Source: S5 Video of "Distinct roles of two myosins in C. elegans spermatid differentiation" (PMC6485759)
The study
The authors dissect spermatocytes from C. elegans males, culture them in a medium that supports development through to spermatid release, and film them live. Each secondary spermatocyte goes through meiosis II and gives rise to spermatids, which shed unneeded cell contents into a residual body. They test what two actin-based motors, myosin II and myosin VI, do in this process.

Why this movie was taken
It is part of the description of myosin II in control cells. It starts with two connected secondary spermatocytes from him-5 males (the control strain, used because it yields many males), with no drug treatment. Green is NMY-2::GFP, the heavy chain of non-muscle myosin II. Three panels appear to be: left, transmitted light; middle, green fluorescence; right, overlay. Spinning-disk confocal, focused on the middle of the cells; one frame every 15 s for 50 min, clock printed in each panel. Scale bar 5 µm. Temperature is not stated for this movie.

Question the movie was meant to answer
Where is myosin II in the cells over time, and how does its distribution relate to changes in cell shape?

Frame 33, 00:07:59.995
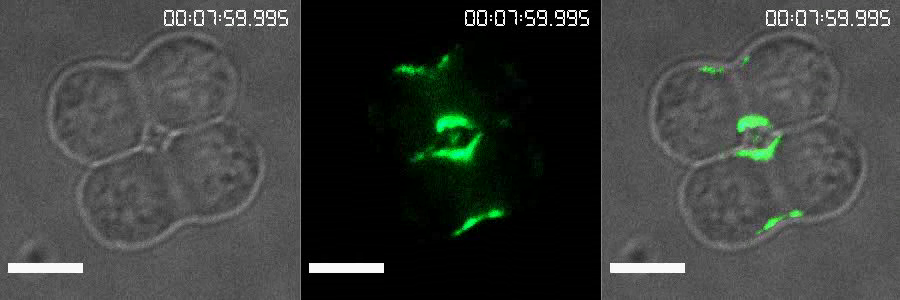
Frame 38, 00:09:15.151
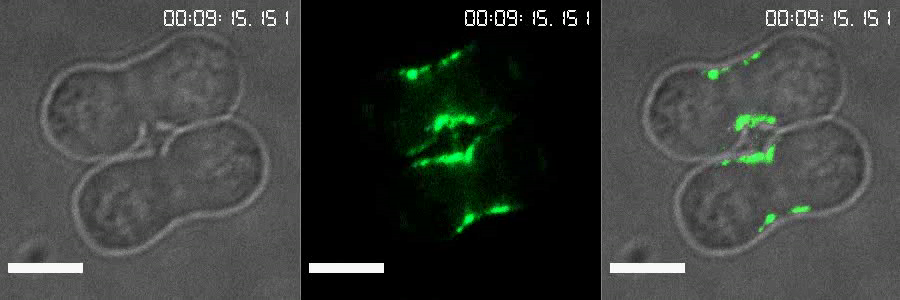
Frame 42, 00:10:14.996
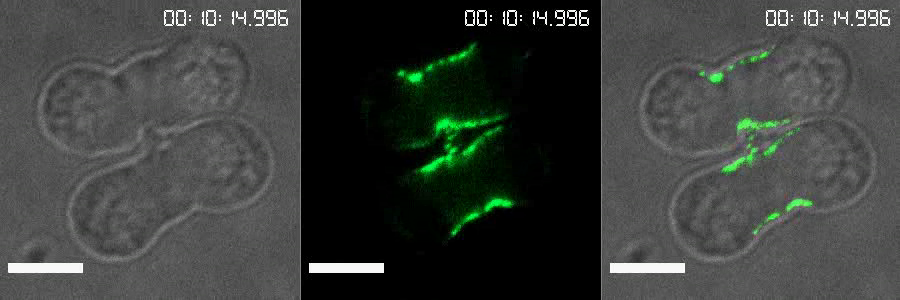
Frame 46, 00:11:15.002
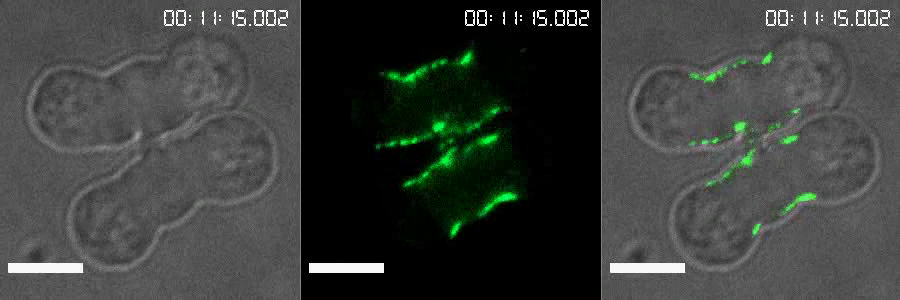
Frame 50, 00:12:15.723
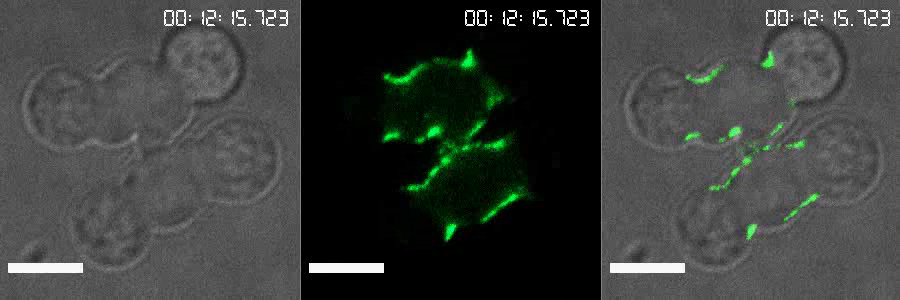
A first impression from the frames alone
Furrow myosin spreads both ways to the spermatid borders as the furrows relax and the residual body swells. The frames show compact NMY-2 bands at the mid-cell furrows break up by 8:00 to 8:30. NMY-2 then occupies longer beaded rows that reach the lobe borders by about 11:15. The middle turns from concave to convex by 12:15. The furrow is therefore not completed: its myosin domain widens while its ends become the new necks. In textbook cytokinesis the ring shortens until abscission. Inference: one contractile domain may be converted from a ring into an expanding sleeve that sets the residual body's extent. My notes treated the new indentations as replacing the old furrows, but they may be the moving edges of the same myosin domain.

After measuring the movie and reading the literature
Furrow myosin widens as residual body grows
In dividing worm sperm precursors, the myosin band that starts to pinch the cell in two stops pinching and widens outward over the growing waste compartment, which is the main finding the source paper already reports for this very movie.

What cannot be tested comes first. Whether furrow myosin itself travels outward, and whether its spreading sets the size of the residual body, need photoconversion and acute inhibition after furrow arrest. Neither is in these files, and neither was found in the passages of the paper I read. What follows is description plus limited inference.

The description is right. As meiosis II ends, myosin II (NMY-2) gathers at mid-cell and a furrow ingresses, then stops. From about 8:00 the compact bands thin at their centres, become beaded rows and widen until their ends lie at the new necks. Outer spans go from 3.0-3.6 to 6.4-6.6 um in the two sisters, and kymographs show convergence followed by diverging streaks. The myosin contour turns from concave to convex at about 11:30-12:45. Widening occurs in 4 of 4 sisters in two control movies with different tags; the curvature flip is clear in 3 of 4. Panel signal shows no bleaching trend, and the focus jump near frame 50 comes after most of the change.

Mechanism is less certain. The lower sister's signal stays steady while streaks diverge, which favours carriage or stretch of existing myosin. The upper sister's signal halves and then recovers, which favours turnover or a focus change. The claim that the sleeve sets residual-body extent is too strong: nmy-2 mutants still bud spermatids and leave a residual-body-like remnant, and SPE-15 is needed to keep NMY-2 inside. Latrunculin after furrowing suppresses expansion, but that tests actin.

None of this is new. The abstract, results, this video's caption, Fig 2A (this movie), S3A Fig, where the widening span is marked, and the model in Fig 7A all state that furrow NMY-2 extends outward as the residual body expands. A later review repeats it.

I added one measurement. Poles also move apart while myosin widens. Over 8 lobes the edge averages 0.31 and the pole 0.26 um/min, so most edge motion on the division axis matches elongation of the middle. But the result is mixed: the edge outran its pole in 5 of 8 lobes and lagged in 3, and two gaps shrank by about 1 um. I had first written that the gap is nearly fixed and that SPE-15 moves outward with the edge; the per-lobe check weakened the first and supported the second in only 2 of 4 lobes. Inward actin movement reported from the poles would also let myosin advance relative to cortex. This remains a caveat on wording, not a discovery.

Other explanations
1. New NMY-2 assembly on expanding cortex while furrow myosin dissolves. For: upper-sister signal halves then recovers; beaded look. Against: no dip in the lower sister; continuous streaks. About 35% as main mechanism; a mixture is likely and unresolved.
2. Separate neck furrows replace the old furrow. For: NMY-2 and SPE-15 foci at the necks in S14. Against: foci connect in kymographs to the edges of the splitting band. About 15%.
3. Myosin advances over spermatid cortex (literal 'extends towards the poles'). For: edge faster than pole in 5 of 8 lobes, and the gap shrinks by 0.9 and 1.1 um in two S14 lobes; actin puncta reported moving in from the poles (Fig 1F). Against: edge slower in 3 of 8; mean gap changes only about 0.2 um. Some advance is likely in some lobes; about 40% that it matters much.
4. Focus or tilt artefact. For: focus jump near frame 50, one S5 lobe leaves the plane. Against: widening is earlier, in both sisters and in S14. Under 3%.
5. Display gain or bleaching. Against: flat panel signal, widening at all three thresholds tried. Under 2%.

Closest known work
PMC6485759 (opened; source): nearest. Same cells, same movie, same claim: furrow NMY-2 stops contracting and extends outward as the RB expands. S3A Fig even marks the widening span. Left as extra here: kymographs, curvature timing, and edge-versus-pole speeds in 8 lobes.
PMC8021524 (opened; myosin VI review): restates incomplete NMY-2 cytokinesis and RB expansion; no new data on spreading in the passages returned.
PMC11040104 (opened; SPE-15/HUM-3): RB formation and spe-15 defects; nothing on NMY-2 spreading in the passages returned.
PMC9713428, PMC9669650, PMC3723691 (not opened, seen as search hits only): nematode asymmetric partitioning; incomplete germline cytokinesis; ring canals.

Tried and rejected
Pole detection in a check clipped at the crop edge; widened in a check and remade per lobe with three thresholds and a median filter in a check. A check's S14 lower-sister row and a check's S14 lower spans are invalid (detection failure; scale bar included); a check replaces them. The claim 'edge stays at a fixed distance from the pole' was narrowed after a check: gap change per lobe was +0.2, -0.1, +0.5, -0.5 (S5) and -0.9, +0.5, -0.4, -1.1 um (S14). The claim 'SPE-15 peak moves outward with the edge' held in only 2 of 4 lobes and was dropped. S14 lower-sister curvature is not counted as a flip. S10 cannot time the conversion. Beads were not tracked singly (they merge at 15 s in one plane). S8 and S10 were judged by eye.

